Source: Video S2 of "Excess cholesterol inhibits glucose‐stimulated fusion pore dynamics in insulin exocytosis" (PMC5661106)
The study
The authors use total internal reflection fluorescence microscopy (TIRFM) to film single insulin granules fusing with the plasma membrane of cultured MIN6 insulinoma (beta) cells, and test how changing cell cholesterol affects this glucose-stimulated exocytosis.

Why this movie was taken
It is an example from the analysis of where fusion events occur in the membrane of cholesterol-overloaded cells. The cell was incubated with soluble cholesterol (5 mM, 30 min, 37°C) and stimulated with 20 mM glucose. It expresses VAMP2-pHluorin, a granule membrane protein carrying a pH-sensitive GFP on its luminal side: dark inside the acidic granule, bright when exposed to the neutral outside medium. TIRFM shows only a thin layer (about 100 nm) at the cell base. Single greyscale panel, with a red box drawn by the authors around a region of interest. Frames were collected at 5 Hz (0.2 s apart); the video has 131 frames. No clock or scale bar is visible.

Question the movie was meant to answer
Where and when does VAMP2-pHluorin signal appear at the membrane of a cholesterol-overloaded cell under glucose, and how does it change afterwards?

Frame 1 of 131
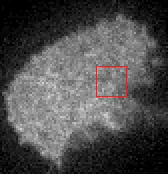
The basal membrane of a MIN6 beta cell is resting between secretory events here, with no granule visibly fusing. VAMP2-pHluorin already in the plasma membrane faces the neutral medium and gives a diffuse glow that outlines the attached footprint, including its pointed processes and a notched, dimmer margin near the boxed region. That margin probably adheres less closely to the glass. Inside the box two faint VAMP2 enrichments just rise above the grain, one near the top and one below the centre on the side facing the lower lobe; neither is as bright as an open granule should be. A brighter patch on the lobe below the box could be a membrane fold, tighter adhesion or earlier-delivered VAMP2.

Any docked granules would be invisible, because their acidic lumen quenches pHluorin. In beta cells generally, glucose metabolism raises ATP, closes KATP channels and depolarises the membrane; calcium entry then lets granule VAMP2 zipper with syntaxin and SNAP-25 and open a fusion pore. The lumen neutralises and pHluorin lights up at that spot. The signal can then spread as VAMP2 diffuses into the plasma membrane, or fade in place if the pore recloses and the granule reacidifies.

This cell carries excess cholesterol, which orders membranes, can alter SNARE clustering and may change pore behaviour. The experiment asks where fusion occurs under that load and what the delivered VAMP2 does next.

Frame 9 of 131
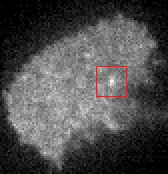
A granule has very probably fused in the boxed membrane, a little inward from the cell's notched margin. Its lumen has met the neutral medium, relieving the quench on VAMP2-pHluorin. The site is indistinguishable from the surrounding membrane at 1.2 s, is already bright at 1.4 s and is a compact, intense spot at 1.6 s. A rise largely complete within one or two frames, in place, fits a fusion pore opening and protons escaping from a granule already at the membrane. A non-acidic vesicle moving into the evanescent field could also brighten, but this spot shows no approach path.

VAMP2 is still concentrated at the fusion site. The dim surround could be its first lateral spread or just optical blur, so the pore's fate is undecided. The granule opened between the two faint VAMP2 enrichments seen in the box beforehand, not on either of them. A weaker spot deeper in the footprint recurs through the interval, perhaps a standing VAMP2 cluster. The rest of the membrane is unchanged, so this is a local event.

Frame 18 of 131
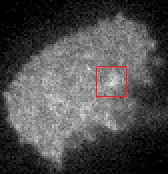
VAMP2 is escaping the fusion site into the surrounding plasma membrane, after being held there for about a second. From 1.4 to 2.4 s the spot keeps the same narrow width. Between 2.6 and 3.4 s it widens almost twofold, first biased toward the notched margin, and its core has begun to dim by 3.2 s. The signal summed over the whole patch does not fall during this dimming; it rises to nearly twice its level during the hold. Dimming with widening and no loss fits lateral diffusion, whereas reacidification behind a resealed pore should lower the total.

The delay suggests two steps: a narrow pore that let protons out but kept VAMP2 in the granule membrane, then pore dilation or granule flattening. Flattening would also explain the rising total, since it brings VAMP2 from the top of the granule down into the brightest part of the evanescent field, although brief clipping of the core makes that rise approximate. VAMP2 clustering at the site could also delay its release. Excess cholesterol might favour either; in endothelial granules, added cholesterol tended to slow pore expansion (PMC3843139), but one event cannot show it here. No other clear fusion appears elsewhere in the footprint.

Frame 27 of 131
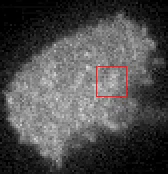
VAMP2 keeps thinning into the plasma membrane around the fusion site. The core weakens steadily from 3.4 to about 4.0 s, and by 5.2 s only a broad, faint patch remains above the neighbouring membrane. As the core loses more than half its height, the patch widens in step, so that the signal summed over it stays nearly constant.

A constant total with a steadily growing area is what free lateral diffusion predicts once the granule membrane is continuous with the plasma membrane. Reacidification behind a closed pore, rapid recapture or strong bleaching would each have lowered the total, so none can account for much of the fading. In insulin-secreting INS-1 cells, VAMP2-pHluorin that brightens the ring around the site likewise marks full fusion, while kiss-and-run stays confined (PMC8083903). Full fusion is therefore the best reading of this event. No second clear fusion occurs elsewhere.

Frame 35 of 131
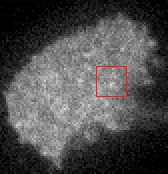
The boxed membrane has settled into a slow phase: the granule's VAMP2 has spread so thinly that only a faint, broad excess stays above the neighbouring membrane from 5.2 to 6.8 s. A lingering low signal is expected from free diffusion alone, because a patch spreading in two dimensions thins ever more slowly, so this tail does not by itself show that VAMP2 is retained.

The small spot that stands out near the box centre at 6.8 s is not a refilling of the site. It lies slightly to the lower-lobe side of where the granule opened, where a faint VAMP2 enrichment was present before the fusion and with similar contrast. It is more likely a standing feature of this membrane, such as a SNARE cluster, an endocytic site or a small fold, than a remnant of the granule.

Deeper in the footprint, VAMP2 remains mottled without any compact spot that rises and holds, so no second fusion is evident despite continued glucose.

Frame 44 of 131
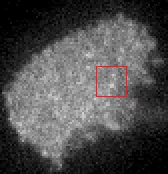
The boxed membrane stays in its slow phase from 6.8 to 8.6 s, as the granule's VAMP2 becomes too dilute to follow and the standing pattern shows through again. A small, weak spot just off the box centre recurs in the same place at 6.8, 8.0, 8.4 and 8.6 s, less distinct in between.

Freely diffusing protein would not stay concentrated in one place, so a small, fairly immobile VAMP2 cluster is likely. It was there before the first granule opened and is not clearly stronger now, which argues against it being VAMP2 left behind by that granule. Endocytic proteins, SNARE partners or cholesterol-ordered membrane might hold it. A second fusion is unlikely, because the spot is far dimmer than the first event and shows no abrupt rise.

Elsewhere the footprint keeps its mottled VAMP2, including a faint recurrent spot deeper in. No other clear granule fusion appears under glucose.

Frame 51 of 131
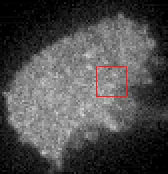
The boxed membrane stays in its slow phase from 8.6 to 10.0 s, holding two weak VAMP2 enrichments rather than a fading remnant of the granule. The small spot near the box centre is clearest at 8.6 to 9.0 s and again at 9.6 s, and lower at 10.0 s, but these changes are within the flicker and its average strength has not fallen. A second faint point nearer the top of the box is present at both 8.6 and 10.0 s. Both points were detectable before the first fusion, so the membrane here is simply patchy in VAMP2, and neither cluster loosening nor endocytic removal needs to be invoked.

Between the box and the lobe below it, a mottled patch of VAMP2 looks strongest at 9.8 s. It was already present at 8.6 s and is weaker again by 10.0 s, so it is more likely a standing cluster or fold than a fusion. No granule clearly opens in this interval despite continued glucose.

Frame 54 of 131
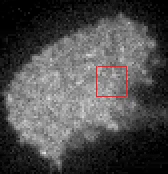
The fusion site shows no new activity from 10.0 to 10.6 s, and its delivered VAMP2 is now close to indistinguishable from the surrounding plasma membrane. Near the box centre only weak, shifting patches remain. The faint point nearer the top of the box recurs in every frame, looking clearest at 10.2 s and broader and dimmer by 10.6 s.

That point is now the steadier feature, so it is probably a small standing VAMP2 cluster separate from the site where the granule opened. It could hold SNARE partners or endocytic proteins, but a low-level fusion cannot be fully excluded. It lacks the strong rise and hold of the first event, and its changes are within frame-to-frame flicker. The VAMP2 patch between the box and the lower lobe also stays in place, which supports a standing cluster or fold. No other granule clearly opens.

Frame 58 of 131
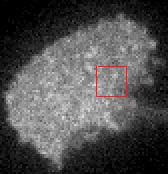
No new granule clearly opens between 10.6 and 11.4 s, and VAMP2 at the box centre is now hard to tell from the surrounding plasma membrane, as expected if the granule's share has dispersed and the weak enrichment there has dipped. The small cluster nearer the top of the box persists. It looks more compact at 11.2 and 11.4 s, but its strength stays level within the flicker, with nothing like the first granule's abrupt lumen neutralisation, so a standing VAMP2 cluster is the likelier reading than a weak pore opening or VAMP2 gathering for endocytosis.

Just outside the box's upper inner corner, two more patches recur through the interval. Their persistence suggests that this membrane holds several VAMP2-rich sites, perhaps SNARE clusters or small folds, so a steady spot alone does not mark fusion. A small bright spot near the lower pointed process fades by about 11.2 s, but it is too weak to separate VAMP2 dispersal from noise.

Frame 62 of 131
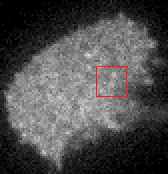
The cell is between clear fusion events from 11.4 to 12.2 s, and the small VAMP2 cluster near the top of the box is holding rather than growing. It is compact at 11.6 and 11.8 s, weaker at 12.0 s and distinct again at 12.2 s. The continued rise that would have suggested a weak pore opening, or VAMP2 gathering for endocytosis, has therefore not appeared. A standing cluster, perhaps held by SNARE partners or a membrane fold, remains the better reading. The isolated bright points elsewhere in the box at 12.2 s are single-frame noise.

The VAMP2-rich patches outside the box's upper inner corner also stay in place, and the one between the box and the lower lobe brightens at 11.6 s and then falls back without spreading. This membrane thus keeps a stable, patchy VAMP2 distribution. Whether excess cholesterol promotes that patchiness cannot be judged without an unloaded cell.

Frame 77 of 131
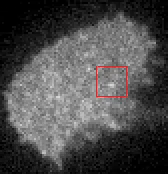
The boxed membrane stays between fusion events from 12.2 to 15.2 s, with its two weak VAMP2 enrichments taking turns to stand out. The one near the box centre recovers from a dip by about 12.8 s and is clearest at 14.8 to 15.2 s, ending as a compact patch spanning several pixels, but this only returns it to about the level seen earlier and is far below the first granule's brightness. The cluster nearer the top of the box stays visible through most of the interval and drops out only at 15.2 s, too briefly to call a loss.

This slow, modest gain differs from the first granule's abrupt lumen neutralisation. VAMP2 may be exchanging with SNARE or endocytic partners at a standing site beside the old fusion point, or the flicker may be largely photon noise; a weak second opening is possible but has little support.

The broader footprint stays mottled, and the VAMP2 patch between the box and the lower lobe persists, with no other clear fusion.

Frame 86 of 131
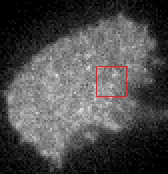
The VAMP2-rich spot near the old fusion site did not develop into a second fusion. It is compact at 15.2 s and still recognisable to about 15.8 s, then weakens to a broken, uneven patch by 17.0 s. It shows neither the sharp rise and hold of the first granule nor a clear spreading halo, so a fluctuating VAMP2 cluster is the likelier reading, although a weak, brief pore opening cannot be excluded.

The small cluster nearer the top of the box is visible again from about 15.6 s and distinct at 17.0 s. Both sites probably hold modest local VAMP2 enrichments whose signal hovers near the noise.

Deeper in the footprint, a spot stands out at 15.8 s and then sinks back, and the patch between the box and the lower lobe is stronger at 17.0 s. That gain is within its earlier fluctuations, so no other granule clearly opens.

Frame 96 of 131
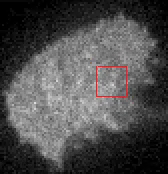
No granule clearly opens between 17.0 and 19.0 s, and the boxed membrane keeps two weak VAMP2 enrichments that rise and fall in place. The upper cluster is most distinct at 18.4 and 18.6 s, then broad and dim by 19.0 s. Near the old fusion site, VAMP2 forms a loose patch at 17.4 and 18.4 s and a small brighter spot at 19.0 s, still without the strong, sustained jump of the first granule. Because this spot has now strengthened again after fading, a fluctuating cluster is better supported than a second pore opening, although the last frame alone cannot rule out the start of one.

Such sites probably exchange VAMP2 with the surrounding membrane, perhaps through SNARE or endocytic partners, but small height changes within the evanescent field or photon noise could produce the same flicker.

Deeper in the footprint, a spot visible at 18.0 s does not hold or spread, so it does not qualify as fusion.

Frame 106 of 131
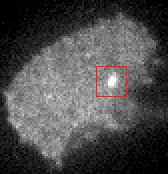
A second granule has very probably fused in the boxed membrane, within the measurement error of the point where the first opened about 19 s earlier. VAMP2 shows only its usual weak, flickering patches up to 20.6 s, then a compact bright spot at 20.8 s that is intense and much larger at 21.0 s. Such a jump without a visible approach again fits a fusion pore neutralising the lumen of a granule already at the membrane.

This event differs from the first. Within 0.2 s of its onset the spot has widened by about half, where the first stayed narrow for about a second, so VAMP2 is probably spreading almost at once. Its total signal by 21.0 s already matches or exceeds the most the first granule delivered, which suggests a larger granule or more than one fusing together. The spot reaches toward the upper cluster, but allowing for the faint signal already there it is close to round, so two granules side by side are not needed.

Repeated use of one small point, with no clear fusion elsewhere so far, suggests a local release site. The two standing VAMP2 enrichments flank this point rather than coincide with it, and neither ramped up before opening. Reopening of the first granule is unlikely, since its VAMP2 dispersed and this signal is larger. Whether cholesterol favours such reuse needs comparison with unloaded cells.

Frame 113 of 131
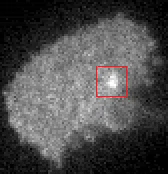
The second granule's VAMP2 is spreading into the plasma membrane throughout this interval, with no clear hold. The spot looks intense and fixed from 21.0 to about 21.6 s, but its centre is at the display's ceiling, which hides any decline there. Around it the signal widens steadily, by a little over half between 21.0 and 22.4 s, and the clipped core shrinks from 21.2 s onward.

The summed signal also keeps rising, reaching by 22.2 s about twice what the first event delivered. A flattening granule bringing more VAMP2 into the evanescent field, continued release, or a further granule joining through the same opening could each do this; clipping makes the early totals lower limits. A rising total with a growing area favours full fusion and argues against reacidification.

Spreading thus began sooner than in the first event, so release timing varies even at one point, perhaps with pore stability or granule size. The arm toward the upper cluster is at least partly that standing enrichment, and no two lasting spots resolve. Elsewhere VAMP2 only flickers, with no other clear fusion.

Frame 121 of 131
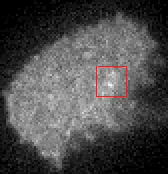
VAMP2 from the second granule goes on diffusing into the plasma membrane. The fusion site is still bright at 22.6 s; by 23.0 s the intense core is gone, and a broader, uneven patch fades slowly to 24.0 s. The core falls by about half while the patch widens, and the signal summed over it changes little, so the VAMP2 is being diluted over more membrane rather than quenched or taken back in.

The patch's area grows at about the same rate as after the first event. The same protein spreading at the same rate in the same membrane supports free diffusion after full fusion in both cases, the main differences being the amount delivered and how soon the spread began.

The remnant still stretches between the old fusion site and the upper cluster, with a small brighter point near the former at 24.0 s. These are mostly where the standing enrichments lay before this fusion, so they give little evidence that VAMP2 is being retained. Elsewhere the footprint stays mottled, with no other granule clearly opening.

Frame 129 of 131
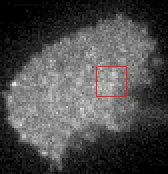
A third granule has probably begun to fuse, this time at the cell's far margin, opposite the notched edge and well away from the boxed site. VAMP2-pHluorin shows no distinct spot there at 24.8 s, a faint one at 25.0 s and a compact bright one from 25.2 s that holds its place to 25.6 s. A rise within about 0.4 s without visible approach again fits a pore neutralising the lumen of a vesicle already at the membrane. The spot is smaller and weaker than the first granule's and has not widened, so a small vesicle, perhaps a synaptic-like microvesicle, which beta cells also release through VAMP2 or VAMP3 (PMC3913683), or a non-acidic vesicle remains possible. If it is fusion, release is not confined to the boxed area, which tempers my local-site idea. Farther along the same margin a weaker VAMP2 enrichment brightens from about 24.4 s, but it rose to a similar level around 13 s and faded, so it is probably a fluctuating site.

In the box, the second granule's VAMP2 keeps thinning over a widening area. By 25.6 s two faint enrichments stand out again, near the old fusion site and the upper cluster, with about the contrast they had before either fusion.

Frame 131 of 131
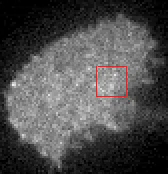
The third vesicle's VAMP2 is still held at the cell's far margin when the recording ends. The spot stays compact in the same place from 25.6 to 26.0 s, so with its onset at 25.0 to 25.2 s it has lasted at least 0.8 s. That makes a momentary flicker unlikely and resembles the first event's hold. It has dimmed only slightly and shows no widening, so dispersal, pore reclosure and a non-acidic vesicle all remain possible.

In the box, a faint VAMP2 patch persists near the old fusion site, while the upper cluster has shrunk to an isolated bright grain that may be noise. The second granule's VAMP2 still raises the whole boxed area, so its dilution is unfinished.

Overall, this cholesterol-loaded cell shows sparse release under glucose: two likely full fusions about 19 s apart at nearly one point, the first held for about a second before spreading and the second larger and spreading almost at once, and a probable third event at the periphery. Whether cholesterol sets this placement or timing needs control cells.

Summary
In a beta cell, acidic granules hide VAMP2-pHluorin until glucose metabolism, depolarisation and calcium entry drive SNARE-mediated fusion; that cascade is known from other work and not seen here. When a pore opens, the lumen neutralises and VAMP2 lights up in place. In this cholesterol-loaded MIN6 cell, VAMP2 already in the plasma membrane outlined the footprint and formed faint standing enrichments, two of them in the box. One granule very probably fused between these two at 1.4 s. Its VAMP2 stayed concentrated for about a second, then spread from about 2.6 s; the core dimmed between about 3 and 4 s while the summed signal first nearly doubled and then stayed level, as expected for a granule flattening into the membrane and its VAMP2 diffusing away. From about 6 to 20.6 s the standing enrichments flickered without a clear fusion. A second fusion began at nearly the same point at 20.8 s, delivered about twice as much VAMP2, and widened almost at once. A smaller probable event began at the far margin at 25.0 to 25.2 s and was still compact at 26.0 s.

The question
The movie answers this for one cell. Where and when are clear: VAMP2 appears abruptly in the boxed membrane at 1.4 s (frame 8) and 20.8 s (frame 105), and at the far margin from 25.0 s (frames 126 to 131). Afterwards both boxed signals widen while their totals are conserved (frames 16 to 30 and 112 to 125), and the area of each patch grows at about the same rate. That is strong evidence for full fusion followed by lateral diffusion; reacidification, recapture or bleaching cannot explain much of the fading. In INS-1 cells, too, spread into the surrounding ring marks full fusion, while kiss-and-run stays confined (PMC8083903). Two events in one author-chosen area hint at a preferred site, yet three events cannot establish a pattern. The paper's example of unloaded cells (Video S1) also shows several sites used more than once. Most of its spots fell to 70% of their peak in about 0.6 s, against about 1.8 s for the first event here. One event against one differently compressed movie is only suggestive, so cholesterol's role is not settled.

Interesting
First, two fusions used nearly one point about 19 s apart, and the second delivered about twice the VAMP2. This could be a SNARE- or calcium-channel-rich release site, with a larger granule or several granules fusing together the second time; the paper's Video S3 shows long-lasting multigranular structures in other cholesterol-loaded cells. I am sure of the overlap and the larger signal, and unsure of the cause. Test it by mapping many events against randomised positions, with labelled syntaxin and a granule marker insensitive to pH.

Second, the first granule held its VAMP2 for about a second and then spread, while the second spread almost at once; its apparent hold came from display clipping. A restricted pore that later dilated, or delayed release from a cluster, could explain the first. Added cholesterol tended to slow pore expansion in endothelial granules (PMC3843139). Confidence is moderate for the hold and low for the mechanism. A co-packaged peptide cargo, faster imaging and brief acid pulses would separate pore dilation, clustering and reclosure, with control and cholesterol-depleted cells for comparison.

Third, the faint enrichments in the box were there before the first fusion and kept about the same contrast to the end, flanking the point where granules opened. They are therefore probably not VAMP2 left by the granules. They might be SNARE clusters, endocytic sites or membrane folds. Confidence is good that they persist and low on what they are. Clathrin or syntaxin co-imaging, a membrane dye and photobleaching recovery could test this.

